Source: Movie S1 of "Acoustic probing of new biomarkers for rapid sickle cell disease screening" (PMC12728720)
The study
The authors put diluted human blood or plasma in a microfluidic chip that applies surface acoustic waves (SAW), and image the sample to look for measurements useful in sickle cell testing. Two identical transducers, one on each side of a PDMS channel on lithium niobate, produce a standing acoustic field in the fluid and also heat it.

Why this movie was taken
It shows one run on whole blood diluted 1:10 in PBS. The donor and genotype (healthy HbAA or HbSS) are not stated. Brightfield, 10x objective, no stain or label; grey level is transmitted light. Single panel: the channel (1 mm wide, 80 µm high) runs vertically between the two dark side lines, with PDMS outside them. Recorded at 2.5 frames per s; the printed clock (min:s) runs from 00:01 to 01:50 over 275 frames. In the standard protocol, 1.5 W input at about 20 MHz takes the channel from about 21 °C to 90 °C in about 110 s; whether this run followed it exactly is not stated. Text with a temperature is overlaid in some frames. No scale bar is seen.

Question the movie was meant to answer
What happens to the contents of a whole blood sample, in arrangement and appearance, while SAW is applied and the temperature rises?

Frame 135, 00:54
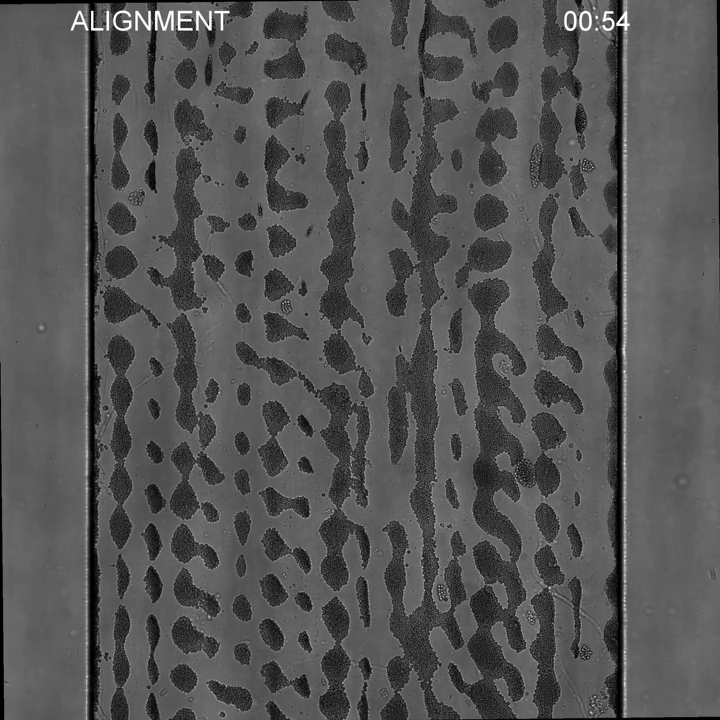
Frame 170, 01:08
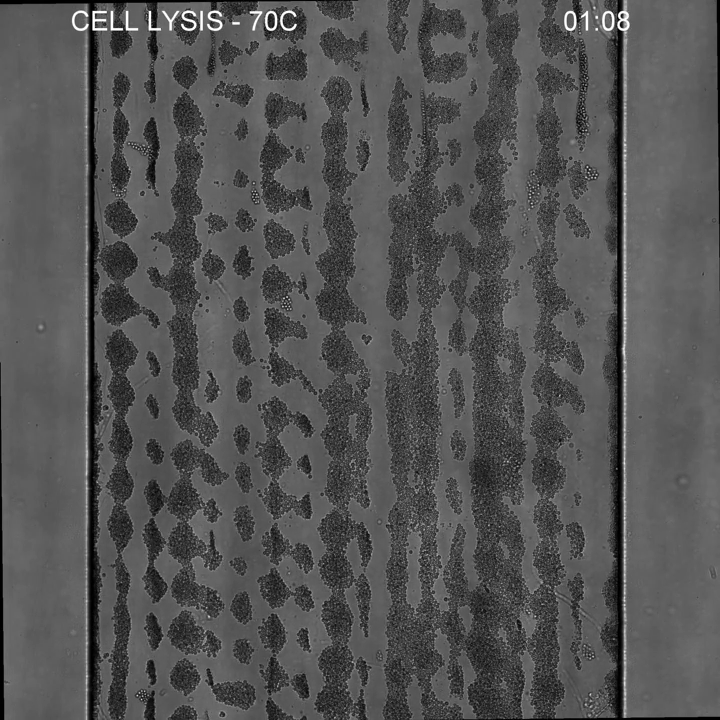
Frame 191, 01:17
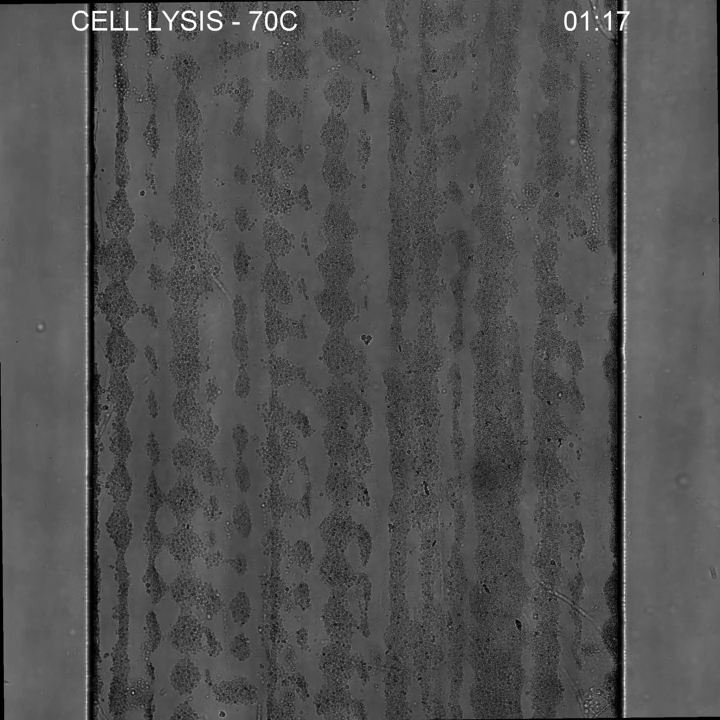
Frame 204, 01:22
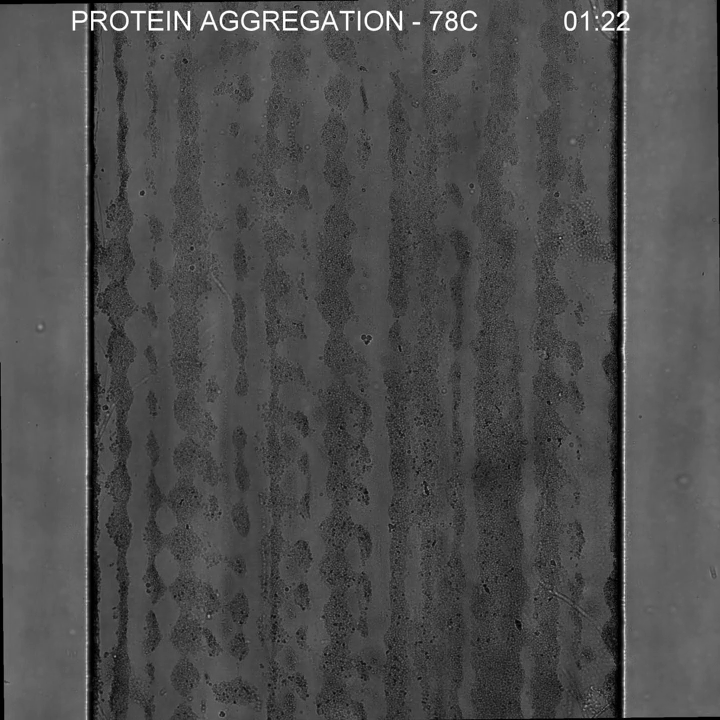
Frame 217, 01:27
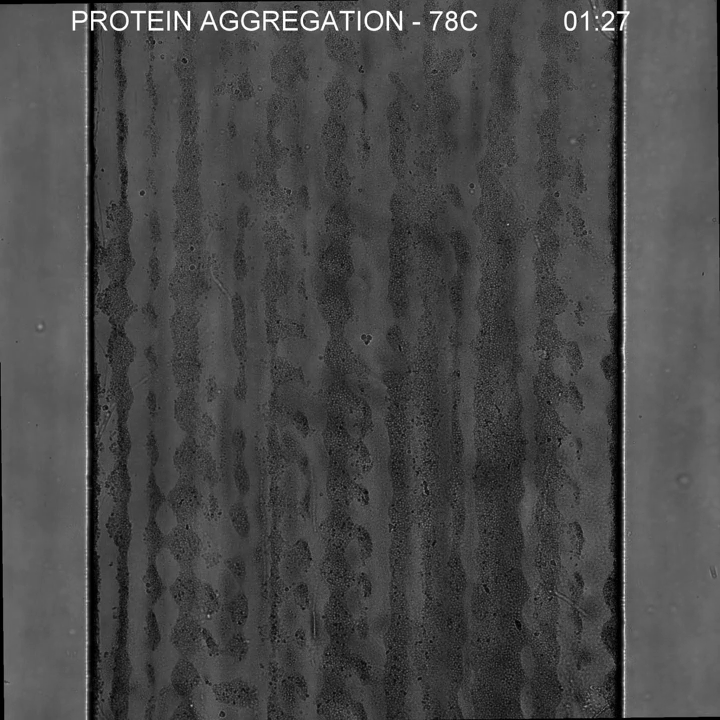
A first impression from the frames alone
Red-cell aggregates loosen before the cells visibly empty. Between about 01:03 and 01:08 smooth islands become lumpy, cells spread and strands fuse, while isolated cells stay dark and about 6 µm wide; paling starts only near 01:10. The cells therefore lose confinement or cohesion several seconds before visible haemoglobin loss. Inference: heat may first change membrane stiffness, compressibility or adhesion, so acoustic packing could report pre-lytic damage earlier than absorbance does. A drop or shift of the field, or stronger streaming, would look similar.

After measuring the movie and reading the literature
Heated red-cell clusters loosen seconds before fading
In one recording, as sound waves heat diluted blood, tightly packed red-cell islands start to come apart about 5 seconds before the nearby single cells visibly fade, and both changes sweep across the channel in the same direction.

The test that would settle the cause, inert beads in the same field, is absent, and there is only one blood movie of unknown genotype. What follows is a firm sequence with an untested cause.

A standing sound field gathers red cells into bands and islands while heating them. At frames 100-116, loosely held, bright-edged cells become uniform dark spheres and islands tighten (area 0.595 to 0.567), about 55-58 °C on the authors' heating curve. They report an intensity peak there and suspect a membrane change. After a quiet period islands become lumpy, cells jostle and strands merge. Then cells fade and the fluid darkens.

Loosening really comes before fading. Local motion rose before island-edge cells paled in 30 of 31 tiles, and in 31 of 31 with thresholds matched to each signal's range. Among 15 cleanly isolated cells with both events, 14 faded after their surroundings loosened and one at the same frame; median lead 13 frames, 5.2 s. One of three less clean cells faded first, three cells faded without a detected local loosening, and two objects never faded. A non-fading object stayed constant, which checks focus and exposure. The first reader's 01:10 for paling is late: edge cells begin at about 01:04.5-01:08. Leakage of a few percent would be missed.

Why do islands loosen? Bands do not move. Cells spread along them: by frame 164, 46% of the gaps in band columns are filled against 12% in sparse columns. Motion is slower than earlier and shows no coherent flow, so streaming is unlikely. Loosening and fading sweep the channel in the same order, as two heat thresholds would. I favour a heat-driven change in the cells' adhesion or acoustic contrast, at about 60%. Against this, bead gaps along bands give way before the bands themselves, which a weakening field would also do; drive frequency was fixed; and late bands are shifted 2 px. Bright clumps, tried as a control, loosen and fade too. Unstacking of cells may contribute.

The paper plots the dip that contains this event (movie second peak at f175-177), but Figs 2A and S2B skip from 23 to 70 °C and the text read never describes loosening. A sister paper already proposes that heating alters red-cell density, compressibility and acoustic contrast before lysis. What remains new is the visible order and its local delay. Repetition is untested; the other movie has no cells.

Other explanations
1) Field weakening or mode change with temperature (about 22%). For: axial modulation falls before lateral (ratio 1.06 at f140, 0.95 at f160, 0.91 at f165); drive frequency fixed during heating; late bands sit 2 px off with correlation 0.6. Against: lateral contrast rises to f160, bands fixed to f170 and recover. Not excluded. 
2) Lysis already under way (about 13%). For: fading follows by seconds and overlaps most of the spreading; 1 clean cell fades at the same frame and 1 unclean cell earlier. Against: 14 of 15 clean cells and 30 of 31 tiles hold at onset. Leakage of a few percent would be missed. 
3) Stronger streaming (about 3%). Against: a check. 
4) Imaging artefact (under 2%). Against: stable PDMS and non-fading object. 
Unstacking of multilayer islands is probably part of the event: resolved minima 4.4 to 5.3 per 100 px2, f156-172, though better separation of cells gives the same reading.

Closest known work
Nearest: PMC12624846 (opened in parts; same chip design, SAW hemolysis assay). It says that between about 40 and 75 °C red-cell membranes change, altering density, compressibility and acoustic contrast, and that the intensity curve oscillates then, perhaps from morphological transitions; an electrical-heating control dips near 49 °C, ascribed to spectrin. Same: pre-lytic, heat-driven change of acoustic properties, so the mechanism proposed here is not new. Left as new: the visible loosening, its order before fading, and the local delay. Its movies and supplements were not available here. PMC12728720 (source, opened): global curve only. PMC13515181 (opened at passages): fever-range review, spectrin and band 3 in thermal damage; no acoustics in the passages read. PMC10097772 (abstract only): shape change and swelling before haemoglobin expulsion after electroporation. PMC7074662 (abstract only): secondary acoustic forces on red cells considered with compressibility and density; heating not mentioned.

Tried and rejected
Bright-centred clumps as an internal control: rejected; they look like red cells at another height, also enlarge and fade, and automatic measures of them were contaminated or noisy. Power spectrum: a 4 px peak dominates only from f166; no clean spacing change. First isolated-cell searches gave 2-3 cells or 6-15 mixed blobs; replaced by 23 relaxed seeds. Gaussian fits: B failed at its first point; A does not fade. Spread direction as a test of field against cell change: informative but not decisive. Swelling: no width growth, limited by resolution. Ten literature searches match titles and abstracts only.

